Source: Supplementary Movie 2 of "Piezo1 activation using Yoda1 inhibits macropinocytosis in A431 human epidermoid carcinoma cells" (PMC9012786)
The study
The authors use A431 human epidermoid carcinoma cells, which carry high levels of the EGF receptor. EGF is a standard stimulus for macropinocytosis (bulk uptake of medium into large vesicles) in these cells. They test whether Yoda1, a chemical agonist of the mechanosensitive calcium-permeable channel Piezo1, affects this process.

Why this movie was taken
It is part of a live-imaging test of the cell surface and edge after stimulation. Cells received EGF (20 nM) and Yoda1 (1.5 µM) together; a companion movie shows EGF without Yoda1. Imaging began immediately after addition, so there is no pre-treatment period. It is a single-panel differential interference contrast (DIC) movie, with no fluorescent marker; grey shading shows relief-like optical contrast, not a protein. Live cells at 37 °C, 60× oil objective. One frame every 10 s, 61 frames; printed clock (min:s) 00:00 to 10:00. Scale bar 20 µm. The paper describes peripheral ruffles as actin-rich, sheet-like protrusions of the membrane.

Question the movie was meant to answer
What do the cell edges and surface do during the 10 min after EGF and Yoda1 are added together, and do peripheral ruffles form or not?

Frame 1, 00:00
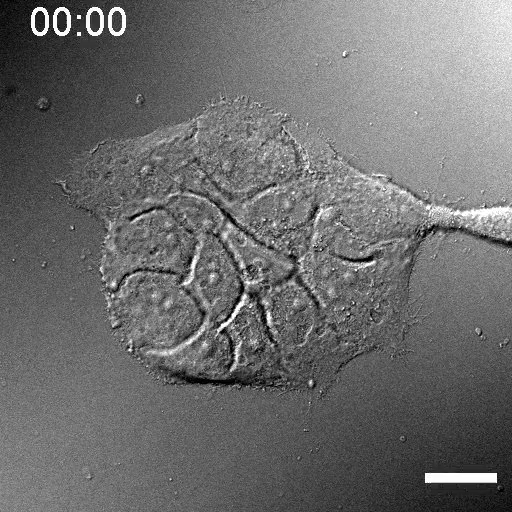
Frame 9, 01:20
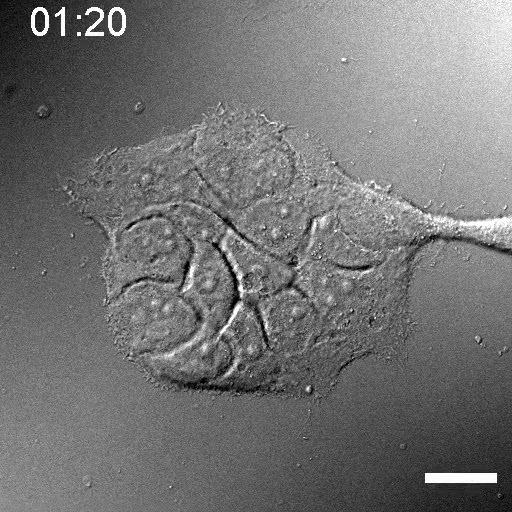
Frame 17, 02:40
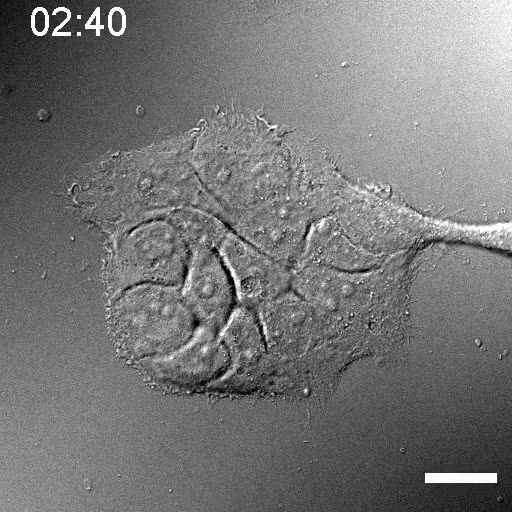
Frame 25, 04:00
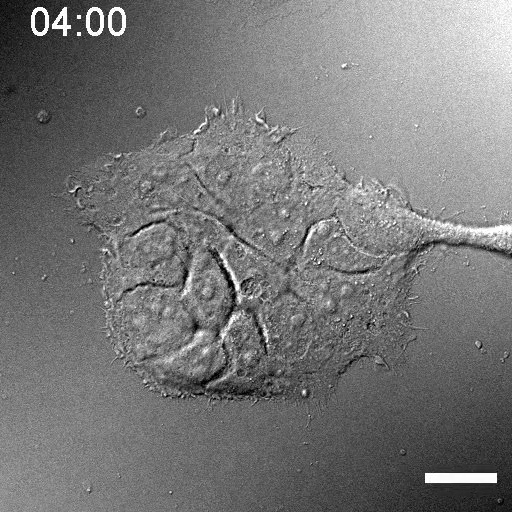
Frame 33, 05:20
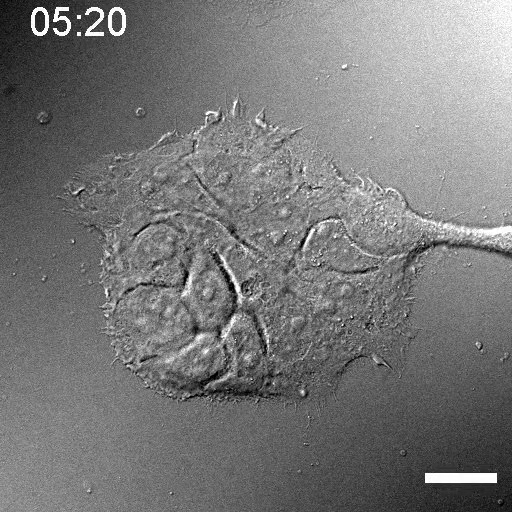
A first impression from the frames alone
An interior cell spreads about 5-6 µm across a fading multicellular vertex while the island's outline barely moves. Seen: at 00:00 this cell's inner border is steep and short, and a dark star-shaped vertex lies between it and the central cell. By 05:20-06:40 the vertex has nearly vanished and the border slopes at about 45 degrees. By 10:00 its lower end has moved roughly 5-6 µm toward the old vertex (estimated from the close-ups), and the cell has a clean arched outline. The notes describe this region only as borders losing relief. Inference: the response may be redirected inward, as a cryptic lamella sliding under or over neighbours or as local junction relaxation, instead of appearing as peripheral ruffling. A tally of the free edge alone would miss it.

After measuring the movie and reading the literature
An inner cell border tilts and shifts 4 µm
In one island of cancer cells given EGF and Yoda1, one border between two inner cells swung about 4 µm sideways as a nearby groove faded; inner grooves also faded in an island that ruffled at its outer edge, so the film gives no good reason to think that ruffling was redirected inward.

First, the limits. The observation is one border of one cell in one island. The tests its interpretation needs, an untreated island and a view of which cell lies above which, do not exist in this material.

The event itself is real. The left border of an arch-shaped interior cell changes from a steep, short step to a straight oblique line while a dark star-shaped groove beside it fades. The raw field slides down about 14 px (3.9 µm), mainly in the first four minutes. After registration to debris, the top of the border is nearly fixed and its lower end moves left 4-5 µm. The vertex loses more than half its contrast and island area is nearly unchanged by a rough mask.

It is less clear that the cell spreads. Its lower border moves inward 1.7 µm, and nearby granules and a nucleolus-like body shift left 1-2 µm. Translation and shear therefore contribute. DIC cannot distinguish a sliding lamella, a moving junction and two flattening surfaces.

Focus change could contribute. The three movies that drift early include those that lose grooves, and the ionomycin movie neither drifts nor loses them. Against it, most vertex fading follows the drift, and debris contrast is broadly stable.

Was ruffling redirected inward? Evidence is mixed and thin. In the TRAM-34 island, which ruffles, interior ridges fade more completely than here: 183 to 15 µm by frame 23, with partial recovery to 75 µm, against 276 to 141 µm in this movie. Groove loss is thus not special to an unruffled island. However, none of seven lines traced on borders in the two ruffling movies shifted more than 1.7 µm net. That speaks weakly for something larger here, but the lines are few, hand-chosen and sometimes of poor contrast. The EGF-only island has too little interior relief at the start (12 µm) for the ridge test; by eye a border lengthens, disappears and re-forms elsewhere. With ionomycin, cells round and relief increases.

The paper shows this field in Fig. 3A and the TRAM-34 field in Fig. 5A but discusses only peripheral ruffles. Supplement text is silent; its images could not be opened. Moving protrusions at interior epithelial junctions are already known in MDCK cells.

Judgement: the movement is confirmed and slightly smaller than claimed. The redirection reading is not supported, though not excluded (about 5%). Ordinary border remodelling is likeliest (about 65%), an active cryptic protrusion less so (about 13%). Cause, including any role of EGF or Yoda1, is untested.

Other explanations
1) Stage drift alone: excluded for the lateral swing; drift is almost vertical and was removed. 
2) Focus change on a sloping border (about 15%): FOR, movies 1-3 share a similar 14-16 px early drift, the ionomycin movie does not drift and does not lose its grooves, and main-movie fine texture dips from 10.3 to 8.3 at frame 13 before recovering to 10.1. The pairing of drift with fading across movies is a point for this rival. AGAINST, debris contrast is broadly stable; 40 of the 47 grey levels of vertex fading come after frame 14, when only about 4 px of drift remains; the border keeps moving afterwards. 
3) Active cryptic lamella or junctional lamellipodium (about 13%): FOR, the 4-5 µm advance is larger than any border shift traced in the ruffling movies. AGAINST, no thin sheet is seen ahead of the border and contents move with it. DIC cannot show layers. 
4) Inward redirection because peripheral ruffling is blocked (about 5%): the size difference in border shift is weakly in its favour; groove loss in the ruffling TRAM-34 island is against it. One island per condition cannot decide.

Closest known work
Nearest paper opened: PMC10173786 (passages), dynamic Arp2/3- and WAVE2-dependent lamellipodia-like protrusions at cell-cell junctions of MDCK monolayers, distinguished there from basal cryptic lamellipodia. Same: membrane movement at interior epithelial borders. Differs: other cells, unstimulated, labelled actin and EM. What is left as new: only that one interior border of an A431 island shifts 4-5 µm within 10 min of EGF plus Yoda1. 
Not opened, abstracts or openings only: PMC8784505 (cryptic lamellipodia in MDCK migration), PMC4320108 (local lamellipodia in endothelium), PMC3459943 (EGF ruffling in MKN1 cells), PMC13613767 (Yoda1 and rapid brain endothelial barrier loss). 
My six searches returned no paper measuring interior borders of A431 islands after EGF and Yoda1; that is a limited search.

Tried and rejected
First registration script failed and was rerun. An integer-step nucleolus tracker was replaced by chained sub-pixel correlation. Some TRAM-34 debris was unreliable, one particle wandering widely, so that movie was registered to island texture, which agrees within about 5 px with the steadier debris. Debris registration of the EGF-only movie failed; island texture was used, so substrate motion is unknown there. The whole-interior dark percentage was weak in two movies and was supplemented by ridge length, which is still uninformative for EGF-only (12 µm at start) and mixes granules with borders in the ionomycin movie (221 -> 708 µm). The earlier draft claimed interior remodelling in 2 of 3 other movies without separating measured from visual evidence; this is now narrowed. The arch-cell area measurement was abandoned.

